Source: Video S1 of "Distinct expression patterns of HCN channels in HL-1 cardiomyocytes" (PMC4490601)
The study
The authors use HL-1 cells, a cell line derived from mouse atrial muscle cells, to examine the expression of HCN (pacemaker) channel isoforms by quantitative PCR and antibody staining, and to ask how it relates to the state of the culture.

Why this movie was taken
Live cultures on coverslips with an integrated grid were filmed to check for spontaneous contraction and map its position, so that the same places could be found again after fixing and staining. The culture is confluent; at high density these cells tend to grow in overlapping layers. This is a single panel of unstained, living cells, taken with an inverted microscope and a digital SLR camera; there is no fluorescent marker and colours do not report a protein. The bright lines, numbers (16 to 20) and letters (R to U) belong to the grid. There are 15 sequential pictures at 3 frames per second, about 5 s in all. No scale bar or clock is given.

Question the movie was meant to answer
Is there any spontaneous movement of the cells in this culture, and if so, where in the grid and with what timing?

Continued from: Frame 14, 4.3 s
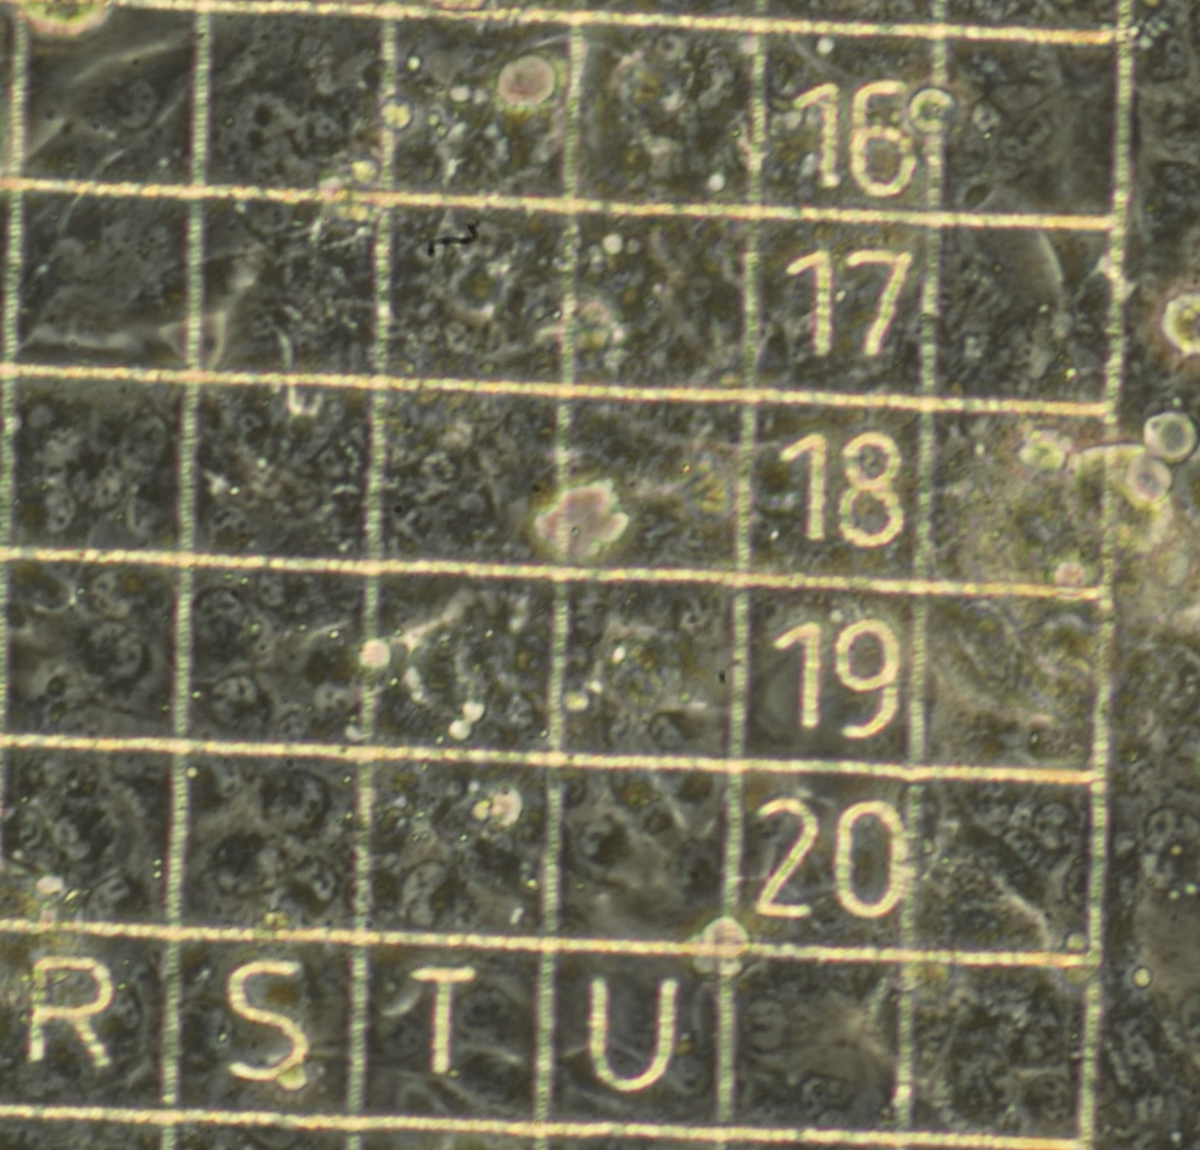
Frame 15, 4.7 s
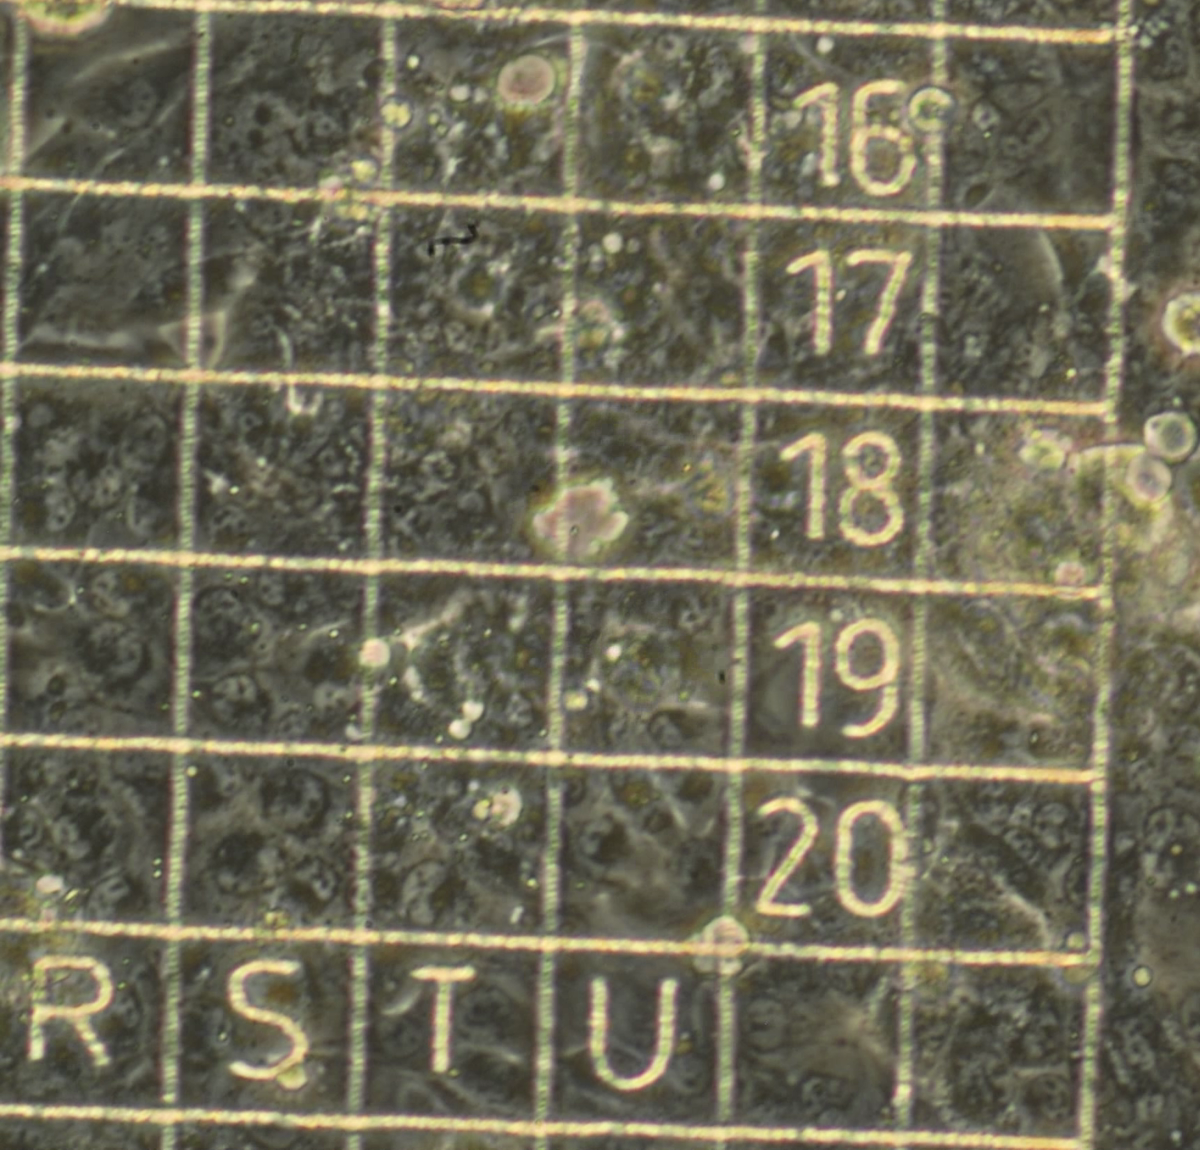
The muscle cells in U19 have relaxed for the fifth time. The small refractile body is back toward the T/U line and compact, its neighbour has come back about half as far, and the pale streak again reaches slightly further toward the T/U line. The grid held still. The cells of U18, T18, T19 and U17 and those beyond the grid beside rows 16 and 17 recoiled in the same frame, probably because calcium is cleared promptly and the stretched cells and adhesions spring back.

For the movie's question, the answer is yes: these cells move spontaneously, most strongly in U19, with five reversible contractions about 1 s apart if none fell between frames. Smaller movements in step surround it, and the cells of U18, and probably those beyond the grid, appear to shorten themselves. The simplest reading is a coupled sheet excited together, in which a few groups shorten enough to show and others are towed. HL-1 sheets conduct at about 20 mm/s (PMC3938655), far too fast for this frame rate to show which group leads. Calcium or voltage imaging could show that. Staining U19 and U18 after fixation could show which HCN isoforms their cells carry, but not by itself whether they drive the beat.

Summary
HL-1 atrial muscle cells form a confluent, overlapping sheet, and part of it contracts rhythmically, most strongly in grid square U19. The cells were relaxed at 0.0 s and appeared shortened at 0.3, 1.3, 2.3, 3.3 and 4.3 s, when a small refractile body riding on them was pulled toward the row numbers by about 2% of a square's width and nearby cell texture shifted with it. In the same frames, cells in U18, T18, T19 and U17 moved less far, as did cells just beyond the grid beside rows 16 and 17. By the next frame each time (0.7, 1.7, 2.7, 3.7 and 4.7 s) all had recoiled, and they stayed relaxed in the frame after that wherever the movie continued. The grid kept still, so the stage was not moving; the clump on the T/U border in row 18 was nudged slightly with the cells under it.

In cardiac muscle generally, such a beat begins when inward currents, including HCN current, and calcium cycling bring the membrane to threshold. Calcium entry then triggers release from the sarcoplasmic reticulum, myofilaments shorten, and calcium removal lets them relax. Only the mechanical end of this chain is visible here; the pacemaking source is not.

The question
Yes, cells in this culture move spontaneously. The obvious movement lies in U19. A weaker movement in step lies in U18, with T18, T19 and U17 around it, and another just beyond the grid's last line beside rows 16 and 17. They shorten at 0.3, 1.3, 2.3, 3.3 and 4.3 s, about once per second, close to the 1.1 s firing cycle reported for HL-1 cells elsewhere (PMC13208127). Comparing 1.0 s (relaxed) with 2.3 and 3.3 s (shortened) and 4.7 s (relaxed) shows it best. Squares farther away, such as R17 and R20, showed no measurable movement.

The movie answers clearly that movement occurs and where it is strongest, but only partly its timing. At three frames per second, two beats per second could give the same pattern, and the upstroke, the true twitch duration and any order of activation between squares are unresolved. Nothing here shows whether HCN channels drive the rhythm.

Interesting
1. The beat is not confined to one patch. The two sides of U18 move toward each other while U19 is pulled toward the row numbers, and the cells beyond the grid also converge, all in the same frames. Simple drag from U19 does not predict opposed movements, so probably several groups shorten together, coupled by gap junctions. I am confident of the shared timing, moderately confident of separate active sites. HL-1 sheets conduct at about 20 mm/s (PMC3938655), so fast calcium or voltage imaging, then connexin and sarcomere staining at U19 and U18, would be needed to find the leader.

2. The second refractile body, nearer the T/U line, moves about half as far as the first, a third one closer to the line about a sixth to a fifth as far, and cells in T19 and S19 less with distance. The contracting cells probably drag passive neighbours, so force fades away from the patch. My confidence is moderate, because attachment may differ between bodies. Faster filming with embedded beads and traction measurement would map active and passive cells.

3. The pull grows from beat to beat: by nearly half for the body in U19, only slightly on the row-number side of U18, and several-fold beyond the grid. Either shortening really increases, or the cycle is slightly off 1 s so that each twitch is caught at a different point, with the groups slightly out of step. I cannot choose between these; recording at 30 frames per second or more would decide. The thicker mass beyond the numbers in row 18 moves only very slightly in time with the beat, probably dragged, so apparent piling up alone may not be enough for strong contraction, though my confidence in that is low.

